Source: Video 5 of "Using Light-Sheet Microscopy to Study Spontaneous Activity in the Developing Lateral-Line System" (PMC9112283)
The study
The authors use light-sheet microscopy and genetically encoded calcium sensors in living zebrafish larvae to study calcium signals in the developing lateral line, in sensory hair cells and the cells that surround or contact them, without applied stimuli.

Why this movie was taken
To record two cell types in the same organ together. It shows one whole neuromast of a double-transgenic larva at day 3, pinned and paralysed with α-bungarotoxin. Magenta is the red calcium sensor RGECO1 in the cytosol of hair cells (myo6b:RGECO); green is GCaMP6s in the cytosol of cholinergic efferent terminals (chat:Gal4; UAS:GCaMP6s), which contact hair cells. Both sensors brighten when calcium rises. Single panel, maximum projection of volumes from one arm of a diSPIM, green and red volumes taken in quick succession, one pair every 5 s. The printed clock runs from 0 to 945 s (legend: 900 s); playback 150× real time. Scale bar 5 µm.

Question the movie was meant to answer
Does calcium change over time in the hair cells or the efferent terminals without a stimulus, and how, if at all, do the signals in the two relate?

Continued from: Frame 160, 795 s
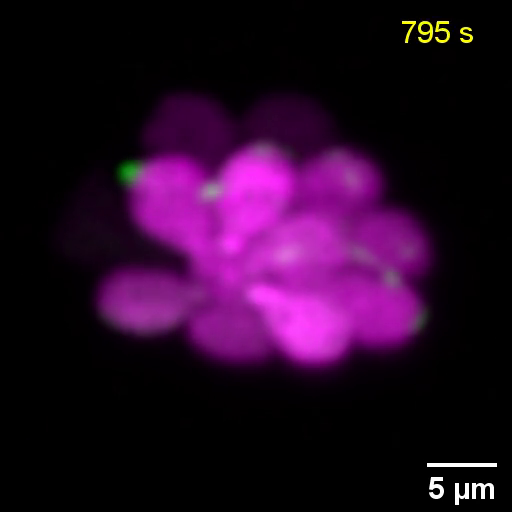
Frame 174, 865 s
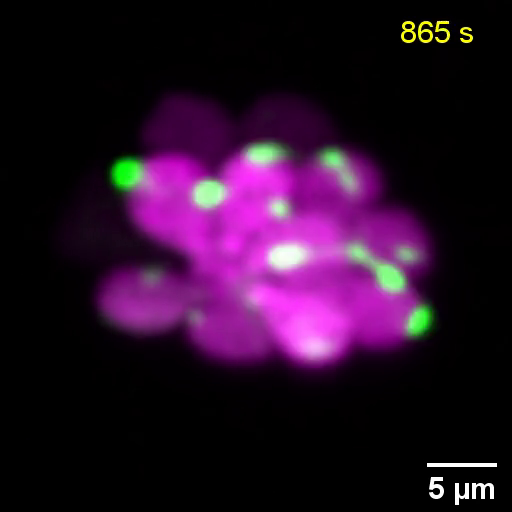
The efferent alternates rest with three arbor-wide bursts of different strength. GCaMP6s stays near baseline from 795 to 810 s, rises weakly at 815 s, rests by 820 s, rises again at 830 s and further at 835 s, is mostly back down by 840 s, and is much stronger at 865 s after rest from 845 to 860 s. The weaker bursts already engage the main boutons; the strongest enlarges their signal and reveals faint spots on or beside the left oval and lower cells. A denser spike train probably brings more calcium into a shared arbor. Slight GCaMP6s remaining in the central bouton at 840 s fades by 855 s, so a small residue may outlast the fast initial drop.

The upper central hair cell holds RGECO steady through the two weaker bursts and is about 4% dimmer at 865 s, but it had already slipped from a brief high at 845 s with the efferent quiet. The central cell meanwhile gains several percent between 840 and 865 s, and the dim edge cells vary only within their usual scatter. Inhibition through α9 receptors that escaped the toxin could explain the upper central step, but its size is within that cell's ordinary fluctuation, so spontaneous decline is at least as likely.

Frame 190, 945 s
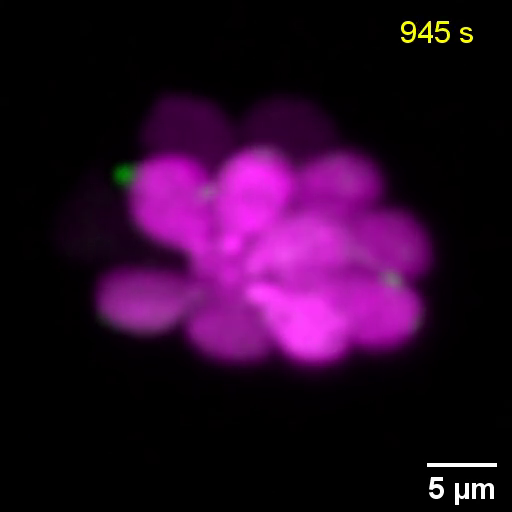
The efferent discharges in closely spaced bursts, more densely here than at any earlier point, then falls silent. GCaMP6s is high at 865 s, at rest at 870 s, high across the arbor from 875 to 890 s, at rest at 895-900 s, partial at 905 s and strong at 910 s, at rest at 915 s, raised again at 920-925 s, and at rest from 930 to 945 s. Only the 875-890 s spell probably reflects sustained or repeated spiking, since calcium otherwise clears within 5 s. The small bouton between the upper central and central cells fades through that spell while larger ones hold, so boutons probably differ in calcium load or clearance as spiking slackens. At 905 s the next burst is just building, strongest in the outer and upper boutons.

Several hair cells gain rather than lose calcium during this firing. RGECO in the upper-right cell rises by about 15% from 890 to 920 s and falls partly back once the efferent is quiet. The upper central, central and lower-right cells are brightest at 905 or 920 s, within bursts, and lower at 930 s. The dim edge cells barely change. This is opposite to efferent inhibition and probably reflects spontaneous entry. Overall, both partners are active without a stimulus, but no consistent coupling between them is visible.

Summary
Hair cells convert water motion into calcium-driven transmitter release, while cholinergic efferents from the hindbrain can inhibit them during movement. Without a stimulus, both were active here, in different ways. The efferent fired about 32 brief bursts spanning nearly all boutons, as expected for action potentials invading a shared arbor. Most filled the arbor in one or two samples (for example 10, 40, 95, 145-150, 185, 205, 270, 310-320, 330, 435, 565, 575, 765 and 790 s); the longest unbroken one ran from 875 to 890 s. Signals were nearly gone 5 s after each burst, so boutons clear calcium quickly. Bursts often clustered, with pauses of up to about two minutes (630-760 s), so central drive is probably episodic.

Hair cells changed more slowly and individually. The left oval cell rose by about 35% from 395 to 450 s and fell back by 500 s; the upper-right cell rose between 310 and 335 s and the lower oval cell peaked at 350 s. The upper central cell drifted by 10-15%, during efferent firing and silence alike.

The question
The movie answers the first half clearly: calcium changes in both partners without a stimulus. Efferent bursts are unmistakable (330 and 545 s against 640 and 945 s). Hair-cell changes are slower and differ between neighbours.

For their relation, no consistent link is visible. At burst onset RGECO changed on average by about 1% or less in every bright cell, against 3-4% from sample to sample in silence, and the upper central cell fell at only 13 of 32 onsets. A 3% dip at each burst would have stood out. Individual cases point both ways: some cells dimmed at 545 s, but most brightened at 565 s, and the upper-right cell rose while the efferent fired (310-330 and 905-920 s). The strongest burst, at 790 s, left hair cells almost unchanged. This does not show that the synapse is ineffective normally, because α-bungarotoxin blocks α9-mediated inhibition of hair-cell calcium [PMC8545859], and in toxin-free larvae inhibition recovers substantially within about 100 ms of a motor burst ending [PMC6947483], too fast for 5 s sampling of a slow sensor.

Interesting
1. Single hair cells have calcium episodes lasting 30-100 s that neighbours do not share, and that start or peak whether or not the efferent fires. I am fairly sure they are cell-specific, but not of their source, which could be CaV1.3 channels or mechanotransduction channels open at rest. Block each in turn and count the episodes.

2. At 245, 335, 415 and 585 s nearly all hair cells, including the very dim edge cells, brighten together, most for a single sample. This is probably a change in red excitation or collection, but a shared calcium event from brief bundle movement is possible; 640 s is similar but spares the two larger dim cells. Confidence is low to moderate. Add a calcium-insensitive red reference, image faster, and use a toxin-free paralysed mutant to retest coupling.

3. Boutons rise together but fade unevenly as discharge weakens (550, 875-890 s), and the upper-left outer bouton stays visible at rest. Boutons may differ in calcium entry, clearance or sensor content. I am fairly sure of the difference, not its cause. Stimulate the efferent with defined spike trains, measure decay per bouton alongside a calcium-insensitive marker, and trace axons to learn whether one or several supply the arbor.

